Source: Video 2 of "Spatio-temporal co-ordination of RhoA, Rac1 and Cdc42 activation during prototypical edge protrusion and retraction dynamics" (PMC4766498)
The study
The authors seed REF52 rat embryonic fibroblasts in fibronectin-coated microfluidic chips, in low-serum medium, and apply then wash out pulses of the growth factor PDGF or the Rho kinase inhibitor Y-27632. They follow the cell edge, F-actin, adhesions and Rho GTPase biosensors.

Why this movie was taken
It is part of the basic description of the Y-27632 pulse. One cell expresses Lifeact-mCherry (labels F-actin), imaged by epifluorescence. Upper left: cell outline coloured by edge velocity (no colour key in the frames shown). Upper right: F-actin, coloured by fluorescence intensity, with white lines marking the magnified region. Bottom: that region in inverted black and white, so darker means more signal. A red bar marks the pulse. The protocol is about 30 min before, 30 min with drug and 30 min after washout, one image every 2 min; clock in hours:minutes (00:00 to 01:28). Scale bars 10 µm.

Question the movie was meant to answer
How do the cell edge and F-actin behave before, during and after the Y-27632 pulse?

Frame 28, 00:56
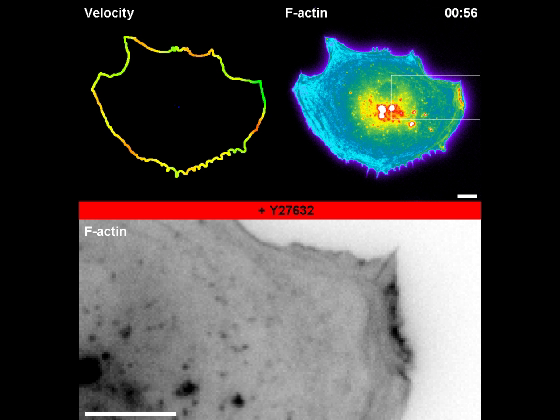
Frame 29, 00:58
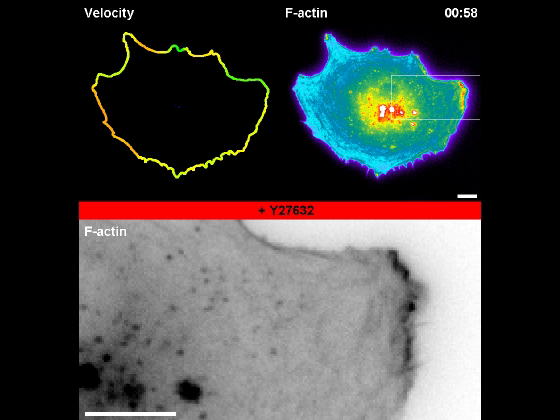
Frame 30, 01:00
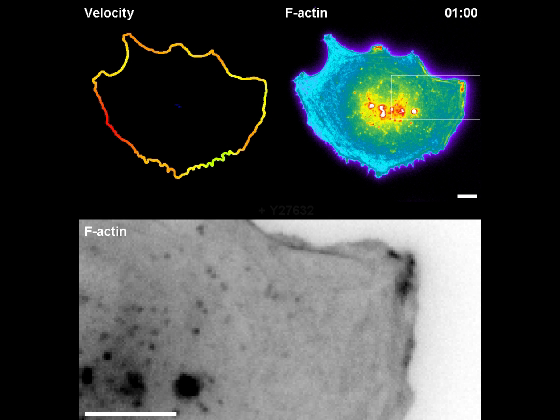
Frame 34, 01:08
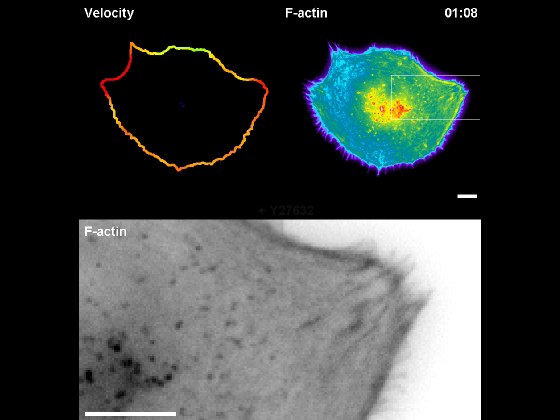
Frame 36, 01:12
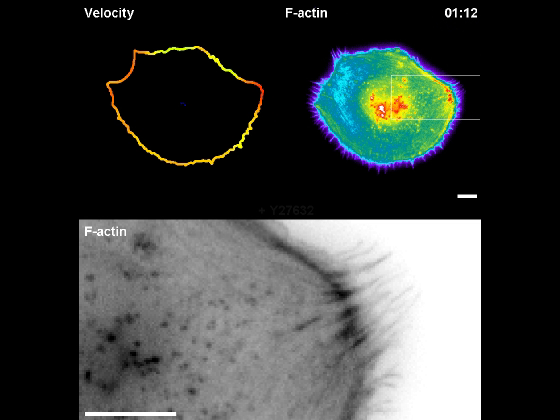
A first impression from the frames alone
Dense ruffles vanish at washout before protrusion stops, leaving a smooth lobe. Seen: dense ridges mark the corner at 00:58 and 01:00 but are absent at 01:02. Thin membrane nevertheless keeps advancing to 01:04, including a smooth, rounded, weakly labelled lobe beyond the shoulder cable that mostly collapses by 01:08. Ruffling and advance therefore separate for a few minutes. Inference: returning adhesion or tension could stop membrane folding before it stops Rac-driven extension. Alternatively the lobe is pushed by pressure as contractility returns, like a bleb. A focus change on medium exchange could hide ruffles.

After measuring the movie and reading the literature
Edge ruffles fade shortly before advance stops
When a drug that relaxes fibroblasts was washed away, dense actin folds at one edge of the filmed cell disappeared within two minutes while that edge crept forward a little longer, but similar fading with advance also happens now and then while the drug is still present.

First, the tests that limit this. The deciding tests (z-stacks every few seconds, Arp2/3 inhibition, raised osmolarity) cannot be run on these files. The one that could, whether ruffles end as often without washout, came out mixed. In S2, 2 of 6 ruffled window-intervals lost their ruffle during drug, one while advancing, against 4 of 5 at washout, two while advancing. In S8 it was 7 of 16 (two advancing) against 6 of 8 (three advancing). These windows are not independent. Loss is commoner at washout, but the sequence is not unique to it.

What is seen in S2 is real. The very bright rim fraction was 0.08-0.16 in every frame from 00:44 to 01:00 and at most 0.003 in the next three; total rim signal fell while ventral spots and edge stayed sharp. The right edge advanced about 2 µm from 01:00 to 01:04, but about 1 µm if counted from 00:58. The smooth lobe was already present with ruffles at 01:00, so it does not result from their loss. Advance was local: the opposite side was retracting by 01:02, and total area peaked at 01:00.

Counting cells, the order is seen in 2 of 5 Y-27632 cells. In S4, tip ruffles fell from 105 to 11 pixels in one frame and the tip reached 2.8 µm further by 01:08, but it also narrowed, and ruffles persisted on the upper flank. S8 shows a ruffle burst and at most one frame of advance. S9 had few ruffles and no later advance. S10 was only viewed; its dorsal clusters persisted.

The likeliest account is that returning contractility and adhesion raise the chance that ruffles end, while extension runs on briefly. The VASP display signal in S4 rises at the same time, which fits, but it is a colour-map proxy and focus could contribute. Cause is untested: Rac, Arp2/3, tension and membrane were not measured here. A bleb is unlikely because the lobe is slow, labelled and precedes returning fibres. Drug removal is dated only by a representative dextran trace, at 2 min sampling.

The paper plots the lag: Fig. 1E for this cell, and Figs 2C and S2D, have protrusion running past the drug box. Its text calls retraction immediate, and Fig. 6 has no intermediate state. Ruffling and extension were already separable by other means (PMC2925818). What remains new is a small detail of order in two cells.

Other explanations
1) Ordinary ruffle cycling that happens to fall near washout (about 25%): raised after a check, since the same sequence occurs in drug. Against: no whole-region rim value below 0.077 at 00:44-01:00 in S2, then three frames at or below 0.003. 
2) Focus or background change on medium exchange (about 10%): haze drops at 01:02. Against: ventral spots and edge stay sharp, integrated rim signal falls, S4 upper flank stays ruffled. High ruffles out of focus cannot be excluded without z-stacks. 
3) Shape change: tip left behind as sides withdraw (about 7% as main cause; clearly contributes in S4, where tip area falls). In S2 the advance is along a broad front (rows 25-160). 
4) Pressure-driven bleb (about 3%): lobe is slow (about 1.4 µm in 6 min), irregular, F-actin labelled, present before fibres return. Membrane and pressure unmeasured.

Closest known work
PMC4766498 (source, opened): the lag is plotted; lamellipodium loss is tied to retraction. 
PMC2925818 (opened in part; nearest): in CHO cells lamellipodium extension and PMA-induced ruffling need different SNARE pathways. Same: ruffling and extension can be separated. Differs: trafficking block and dorsal ruffles, no ROCK washout. Left as new: only the time order at washout, in 2 of 5 cells. 
Openings only, not opened: PMC3376739 (RhoB-depleted cells ruffle but extend and adhere poorly), PMC3086868 (adhesion alters keratocyte protrusion), PMC4029798 (light-driven Rac1 motility). 
From memory, untested: Borm 2005 on ruffles as poor lamellipodial adhesion; ROCK inhibition raising ruffling (Tsuji 2002, Totsukawa 2004).

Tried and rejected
Outline sectors of a check: bad centre, discarded; redone in a check (outline areas at frames 27 and 29 failed, unused). All-movie ruffle counter of a check: insensitive in S2 (0-16 px, zero in many drug frames), contaminated in S4, where it rose again to 257 px at 01:14. First drug-versus-washout sector test, a check: failed as a test (S2 sectors counted interior, S8 found no ruffles), replaced by a check. In a check the S4 tip windows were too insensitive to judge (1 event at washout, 1 in drug at ratio 1.35; none at 1.6) and their radius values jump because a wrong edge is caught at some frames; a check is used for S4. Not possible here: z-stacks, faster sampling, Arp2/3 or osmotic tests. Literature searches on washout and myosin reactivation found no direct match.

